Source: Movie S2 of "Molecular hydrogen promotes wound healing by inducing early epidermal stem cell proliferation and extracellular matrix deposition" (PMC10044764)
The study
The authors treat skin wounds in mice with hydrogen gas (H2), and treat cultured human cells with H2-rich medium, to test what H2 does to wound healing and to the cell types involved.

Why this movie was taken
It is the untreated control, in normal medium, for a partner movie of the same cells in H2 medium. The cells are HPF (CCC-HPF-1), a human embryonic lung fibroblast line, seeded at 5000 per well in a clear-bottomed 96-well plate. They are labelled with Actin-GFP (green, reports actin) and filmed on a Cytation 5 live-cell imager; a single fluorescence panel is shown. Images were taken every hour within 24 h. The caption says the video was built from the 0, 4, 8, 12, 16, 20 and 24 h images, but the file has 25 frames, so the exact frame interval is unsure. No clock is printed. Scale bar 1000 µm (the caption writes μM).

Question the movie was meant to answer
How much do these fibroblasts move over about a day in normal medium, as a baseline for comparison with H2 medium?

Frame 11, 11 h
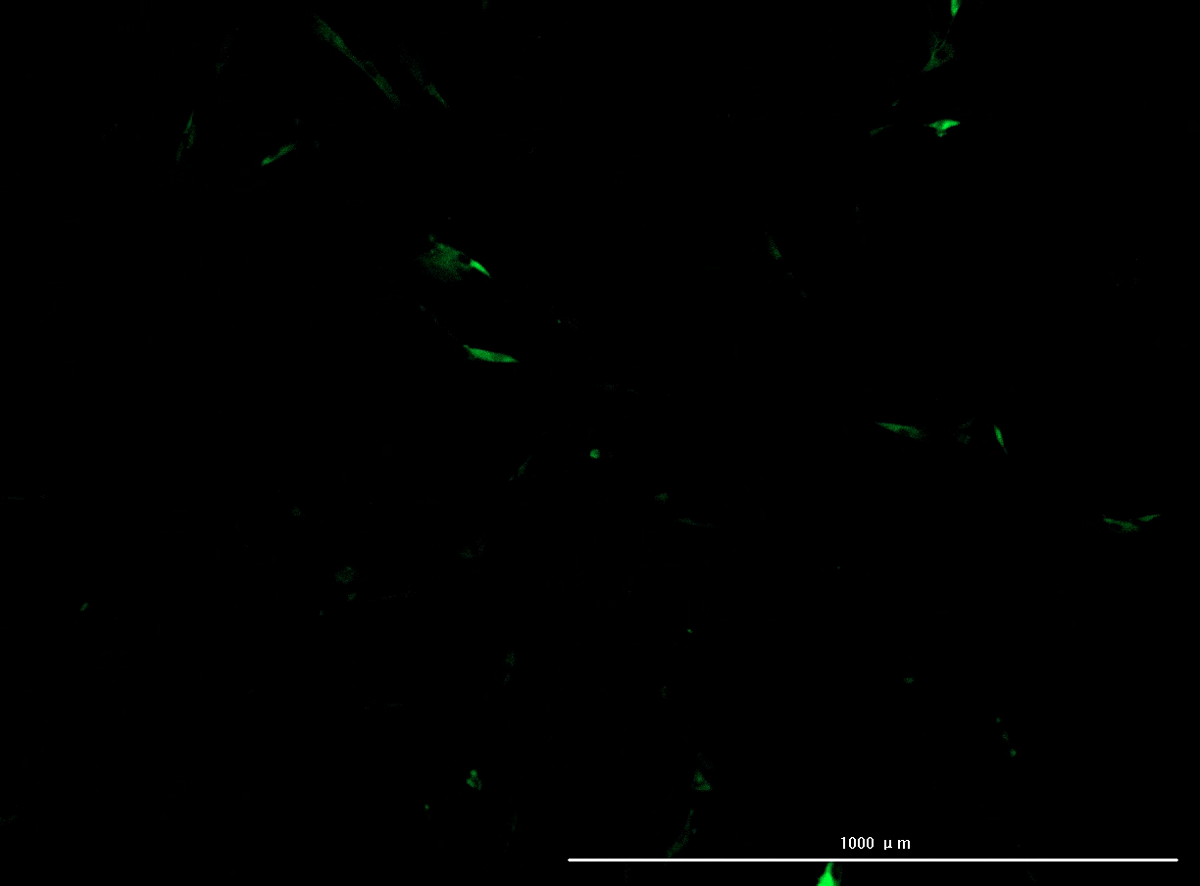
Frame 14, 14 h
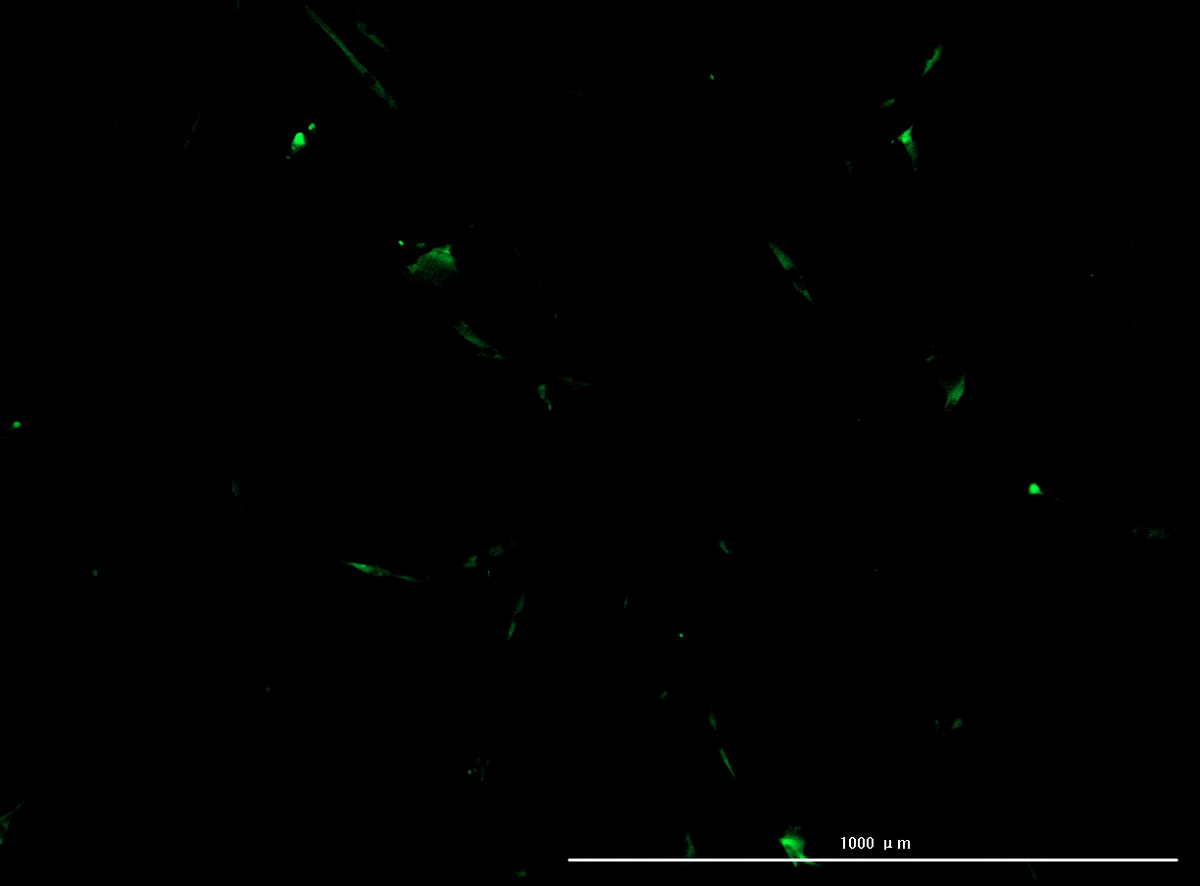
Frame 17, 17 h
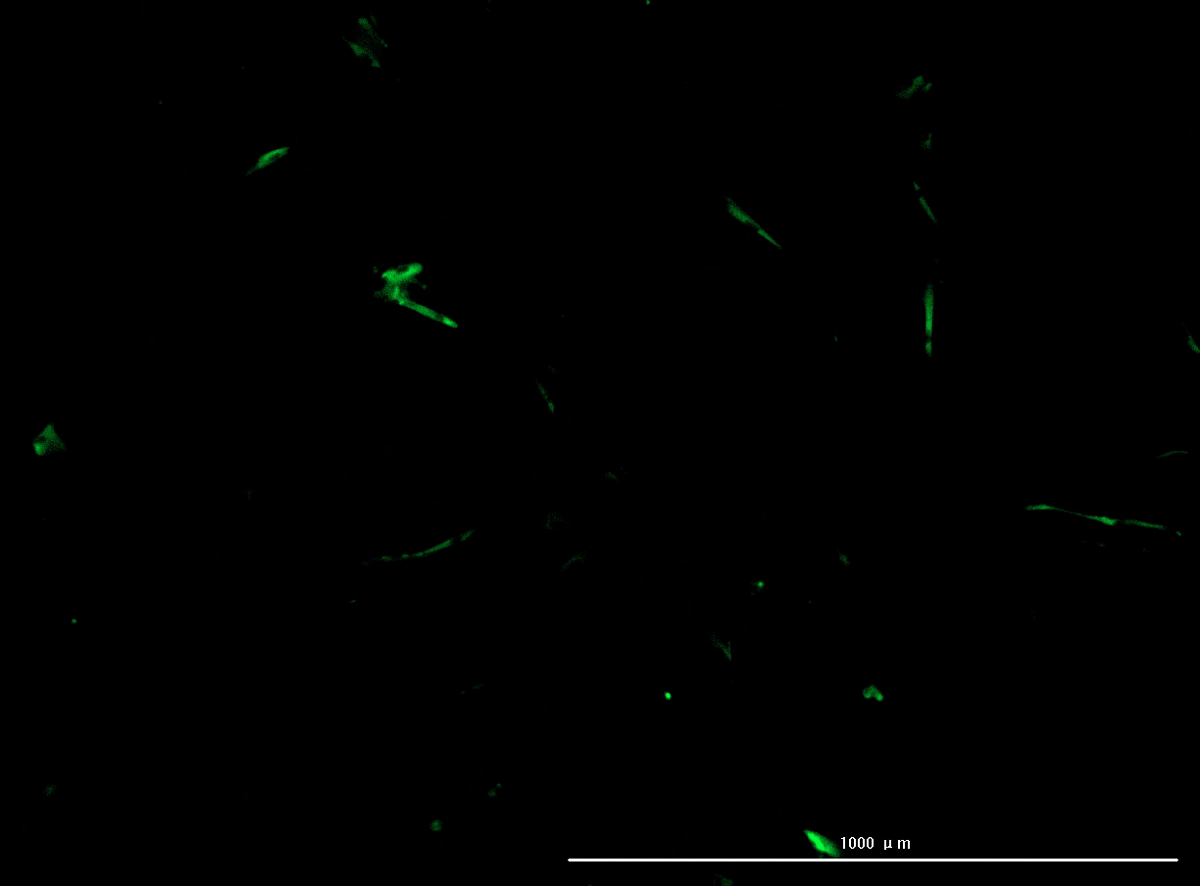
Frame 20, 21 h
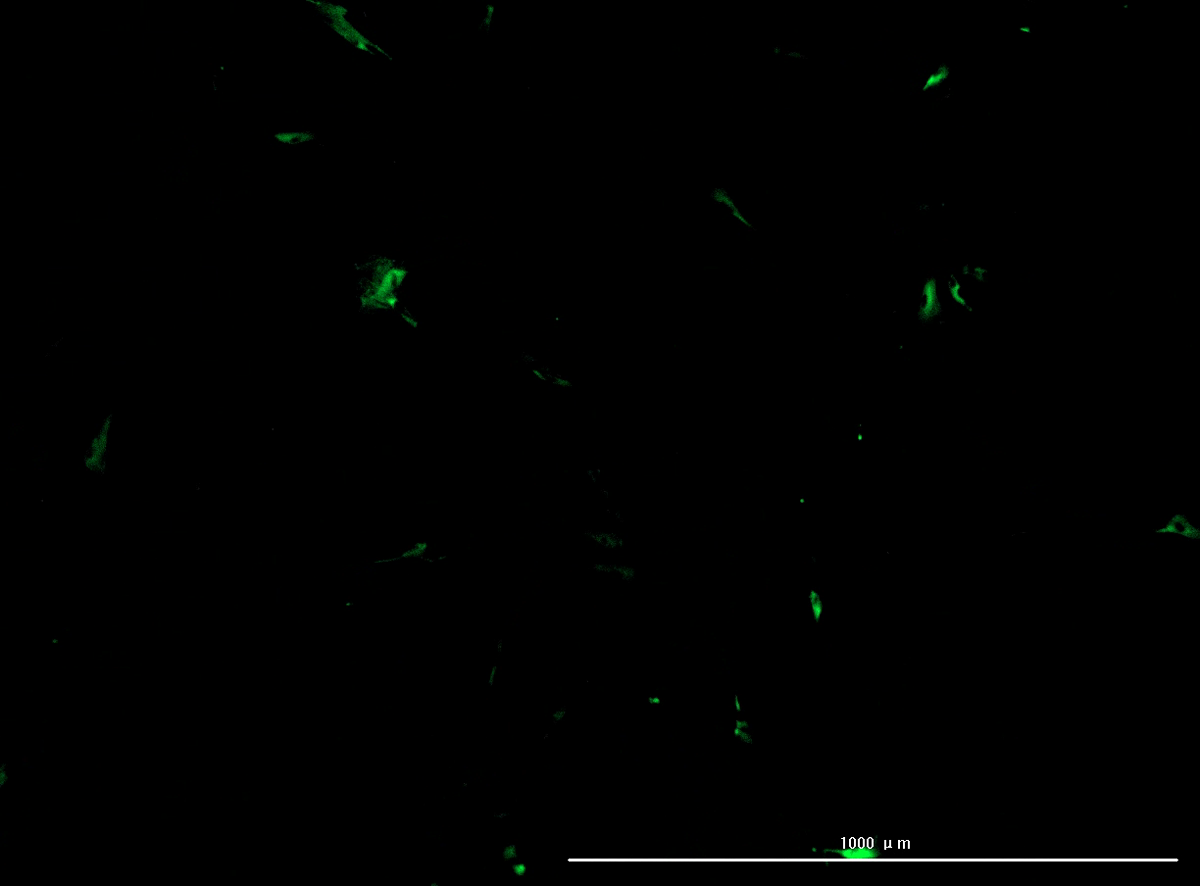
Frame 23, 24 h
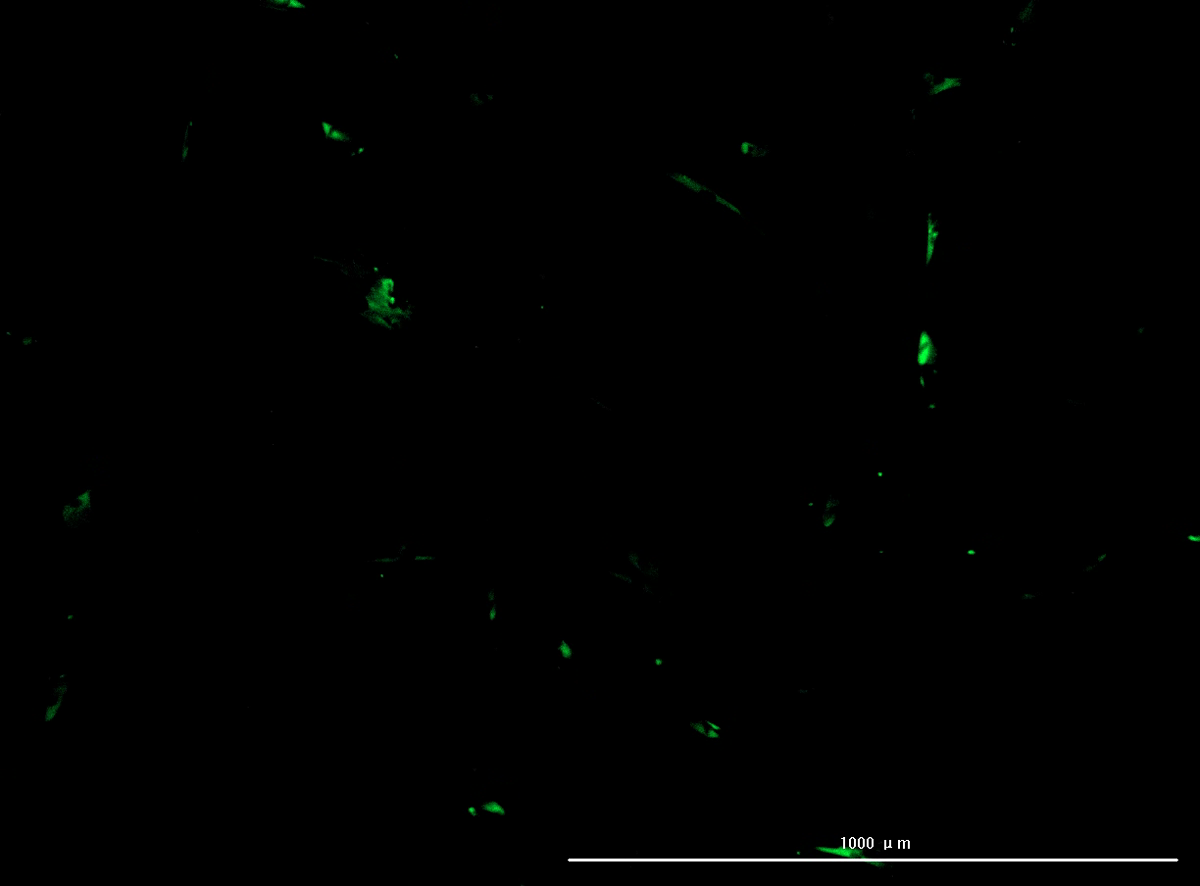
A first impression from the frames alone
Cells line up in a vertical file and one shuttles back and forth along it. Seen: from 15 h several cells lie nearly in one vertical line. The main cell climbs roughly 150 µm by 20 h, then returns about 115 µm by 24 h, with sideways deviation of only about 25 µm. By 24 h the neighbour from the close encounter has elongated on the same line above it. Notes 9-10 explain the reversal by contact, but not why both cells stay on one line. Established: fibroblasts on narrow adhesive lines become elongated and move one-dimensionally. Inference: an invisible linear guide, such as deposited matrix, a scratch or an unlabelled elongated cell, combined with contact-triggered reversal.

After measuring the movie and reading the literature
Fibroblast moves up, then back, near a neighbour
One spindle-shaped lung fibroblast moved about 160 µm up the image, turned while another cell was close and moved back; its lining up with other cells is no better than chance in a rough test, and neither a hidden track nor contact is shown to be the cause.

The movie shows actin-labelled human lung fibroblasts over about a day. The reader saw a vertical file of cells and one cell shuttling along it, and proposed an invisible guide with contact-triggered reversal. Neither cause can be tested directly: there is no image of the substrate, and dim cell edges are clipped.

The shuttle is real, in one cell. From 14 to 18 h a spindle-shaped cell climbs 159 µm with 7 µm of sideways spread, its long axis within 4° of vertical. It turns at 18 h, a frame missing from the reader's sheet, and moves 192 µm back by 24 h. On the return it is broader, strays 31 µm, and at 23 h lies across the line. Drift is too small to explain this.

The file is weaker. Visible objects drop from 67 to about 17 as the display clips, so several 'cells' are specks or fragments. Random layouts hold as full a strip with probability 0.08-0.40 in three frames and 0.75-1.0 in eight. One neighbour does elongate at 22 h on the main cell's earlier x.

The best reading is ordinary on-axis motility with a reversal. Closest approach to another object, 9-14 µm, falls at 17-18 h, at the turn. But a gap of 13 µm at 22 h brings no turn. Across both movies reversals were close to a neighbour in 12 of 45 cases and straight moves in 24 of 191; the trend is weak within each movie, and most reversals had no bright neighbour near. Contact as cause stays unproven. In the H2 movie another spindle cell also backs up and returns on its own axis.

Measurements favouring a guide exist. Elongated objects repeat the orientation of earlier occupants of the same place (63 of 88 and 190 of 316 pairs, against 20 and 70 expected), and collinear pairs exceed shuffled ones. Broken tracks and fragments of one cell would produce both, so they do not decide. No feature is seen at the line early on, and Methods describe scratching another cell line.

The paper reports only moving distance; Fig. 5E-F marks one control cell. Reversal after collision on lines (PMC3773336), oscillation over footprints (PMC8257581) and fibroblast tracks (PMC10431708) are known. This is one example of a known kind.

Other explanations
1. Hidden linear guide (matrix, membrane tracks or scratch), about 15%. For: x stays at 926-930 on the way up; the neighbour later sits at 927-930. Across the movies, elongated objects found where a nominally different elongated object lay 3-6 frames earlier match its orientation within 20° in 63 of 88 pairs (main; 19.6 expected) and 190 of 316 (Movie S1; 70.2 expected). This is what guidance would give, but broken tracks of the same cell count as different cells, so it does not decide. Against: no vertical feature at x=925 in f1-3 (but a matrix would be unlabelled); loose return; file not rare. Methods describe scratching ESF, not HPF.
2. Corridor between dim, clipped neighbours, about 10%. For: dim cells cross this area early and fade from display by f5-6. Their later positions are unknown.
3. Display or codec artefact or drift, about 5%. Explains fragmented 'several cells', not the shuttle.
Spontaneous and contact-triggered reversal both fall inside the preferred reading and are not separated.

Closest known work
PMC3773336 (opened), nearest: cells on 22-µm fibronectin lines collide head-on and reverse; it also recounts Abercrombie's contact inhibition in fibroblasts. Same: reversal at an encounter on one axis. Different: neural crest, imposed lines, many collisions.
PMC8257581 (opened): single MDCK cells oscillate on printed lines, guided by their own footprints. Same: back and forth over a used path. Different: epithelial, imposed tracks, many cycles, no contact.
PMC10431708 (opened): fibroblasts leave stable tracks that steer cancer cells. Different: tracks imaged; followers are cancer cells.
PMC2654121 (Doyle 2009): not in the collection, a lead only.
Left as new: nothing beyond one more example, in HPF cells on an unpatterned plate.

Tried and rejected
Collinear pairs with shuffled orientations: 26 against 10.5 expected (main), 82 against 33 (Movie S1). This went against my reading; set aside because fragments of one cell count as pairs, and the listed main-movie pairs did not include the vertical file apart from one oblique pair in f22.
First gap measurement counted specks of 9-11 px as neighbours in f17, f20 and f21; replaced by a check.
Footprint orientation test: large excess, not decisive because identities break.
Codec bias: elongated objects in the main movie show no clear spike at 0°.
Some automatic tracks looked like identity swaps, so track counts are rough.

